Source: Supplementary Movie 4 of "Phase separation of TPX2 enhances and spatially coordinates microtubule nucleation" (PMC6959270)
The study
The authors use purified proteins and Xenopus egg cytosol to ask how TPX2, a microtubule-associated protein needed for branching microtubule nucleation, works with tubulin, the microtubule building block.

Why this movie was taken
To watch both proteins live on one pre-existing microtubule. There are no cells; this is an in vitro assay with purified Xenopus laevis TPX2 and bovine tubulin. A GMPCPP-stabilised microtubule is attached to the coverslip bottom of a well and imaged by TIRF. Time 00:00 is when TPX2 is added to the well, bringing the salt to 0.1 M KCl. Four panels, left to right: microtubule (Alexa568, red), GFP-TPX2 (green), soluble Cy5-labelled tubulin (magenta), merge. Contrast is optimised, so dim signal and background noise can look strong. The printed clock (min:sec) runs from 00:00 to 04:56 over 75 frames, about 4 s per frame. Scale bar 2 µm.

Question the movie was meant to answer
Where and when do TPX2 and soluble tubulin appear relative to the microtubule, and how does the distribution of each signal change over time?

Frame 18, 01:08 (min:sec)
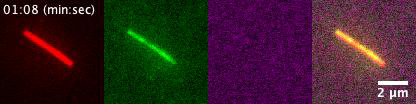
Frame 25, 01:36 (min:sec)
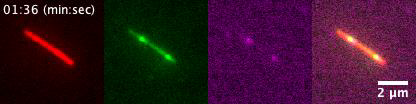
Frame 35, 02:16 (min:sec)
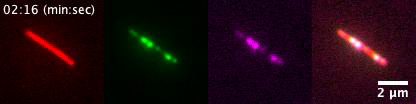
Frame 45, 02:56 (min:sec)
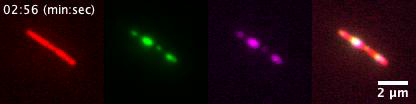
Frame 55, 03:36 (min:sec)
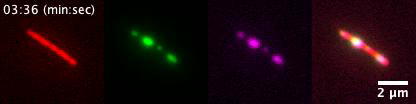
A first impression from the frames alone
The larger pair of TPX2 condensates fuses faster than the smaller pair on the same filament. Seen: the bright upper pair, in contact at about 02:12, is one compact body by about 02:24-02:28. The main cluster and small neighbour near the lower end are close by about 02:04-02:12, still distinct at 02:36, elongated at 02:56, and not fully round at the end. Established: for one simple liquid, relaxation time scales with size, so the smaller pair should relax at least as fast. Inference: the two pairs may differ in material state or in grip on the lattice. The upper partner probably came from solution and may be fresh and loosely attached, while the lower pair grew in place and may be wetted, pinned or aged. A gap between the lower spots below resolution, delaying contact, would also explain it.

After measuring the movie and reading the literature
Smaller droplet pair merges later and more gradually
On one microtubule, two pairs of neighbouring TPX2-tubulin droplets were followed: each first kept a constant spacing of about 450-480 nm and then merged, the smaller pair starting about 13 s later and closing more gradually, but with one pair of each kind the cause cannot be told.

The cause is untested, and the comparison rests on one larger and one smaller pair on one filament. A third fusion, mentioned in the movie description, could not be timed.

TPX2 coats a stabilised microtubule, beads up, recruits tubulin, and neighbouring beads merge. The first reader saw the brighter pair become one body quickly while a smaller pair near the lower end lingered, the reverse of what size alone predicts for one simple liquid.

The ordering is seen. A partner appears abruptly beside the upper droplet at 02:08, in GFP one exposure before tubulin; landing from solution is an inference. The two centres stay about 475 nm apart for 12 s, then close by 76 nm in one frame interval. The lower pair holds near 450 nm until about 02:32 and then closes by at most 31 nm per interval in GFP. Ten percent of the change is reached at 140 s in the upper pair and 153 s in the lower. Tubulin agrees. Simulated blur does not imitate this fall.

So counting from 02:04-02:12 charges the lower pair with more than 20 s of waiting. Its spots are no wider across the filament than the blur, so an invisible gap is plausible. That estimate is rough: applied to the upper pair it also leaves a small gap. And waiting is not the whole difference. After aligning onsets the lower pair takes 22-31 s against 11-15 s. It remains slower for every common endpoint tried, although the ranges across endpoints touch. The upper body is not round either, staying at aspect ratio 1.4 while the lower ends at 1.29.

Filling of the space between the lower spots by deposition or exchange is not excluded. Lattice grip and age remain possible, but no measurement here addresses material state.

The paper marks only the upper event and calls it fusion; Supplementary Figs 1, 3 and 4 add no fusion times. In its solution movie two of three fusions measured follow size; the third, a small late droplet, stays necked, even at 30 minutes. Recovery after bleaching is slow and partial on and off microtubules. A later preprint reports TPX2 condensates becoming more viscous over minutes. Slow or stalled TPX2 fusion is therefore a known kind of behaviour. What is left as new is small: timings for two pairs on a filament, each with a wait before merging. Setru 2021, the obvious neighbour, could not be read.

Verdict: correct visual ordering, overstated contrast, cause undecided. Many pairs, faster imaging and bleaching one partner would decide it.

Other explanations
(a) Different grip on the lattice or age (first reader), about 25%. For: abrupt arrival of the upper partner; post-onset slowness of the lower pair; TPX2 condensates get more viscous over minutes (PMC13308056); one late solution fusion stays necked to 30 min. Against: pairs differ in age by tens of seconds; the upper main droplet also grew in place; the two earlier solution fusions follow size; the upper body stays at aspect ratio 1.4. Untested: no droplet's material state was measured.
(b) Exchange or deposition between the lower spots instead of motion, about 15%. For: amplitude ratio drifts, both widen, and the lost spacing is mostly the neighbour's inward shift (u2 23.4 -> 20.7 px, u1 15.4-16.4 px). Against: adding material to a fixed fainter neighbour raises su2-sp2 in simulation, whereas it falls. Filling the space between the spots was not simulated and is not excluded.
(c) Display, focus or blur, about 5%. For: all droplets widen together after about 03:30. Against: both channels agree on timing; simulated blur does not give the fall.
(d) Upper partner grew locally and did not land: not excluded; no neighbouring spot emptied.

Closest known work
Nearest: PMC6959270 (source, opened by passages): reports the same fusions; left over here are only the times for two pairs and the waiting period.
PMC13308056 (opened by passages; preprint): TPX2 condensates on microtubules, about 500 mPa s, more viscous over minutes; bundling, not pairwise fusion on one filament.
PMC10284871 (opened by passages): TPX2 coats then beads; cites rapid loss of dynamics on ageing. No fusion timing.
PMC8514506 (opened by passages): free droplets; fusion time proportional to radius (R 0.8-8 um) within a material, 59-fold spread between materials. These sizes are larger than here.
PMC8924231 (opened by passages): simulations; ageing droplets stall aspherical.
PMC8390506 (opened by passages): nothing on fusion kinetics found.
Abstract openings only: PMC11788481, PMC8613291, PMC4490368. Setru 2021 Nat Phys, the obvious neighbour, was not found by search and not read; it may contain this.

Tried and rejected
Aspect ratio alone as a rounding measure: growing blur lowers it. Independent-width two-spot fits before frame 33 unstable. Tubulin frame 50 upper fit (655 nm) failed and was excluded. Third fusion at the upper-left end: fit not usable. Peaks in line profiles too coarse for timing. The 2.5 px green/magenta offset was treated as misregistration. No capillary time was computed because TPX2 surface tension could not be read.

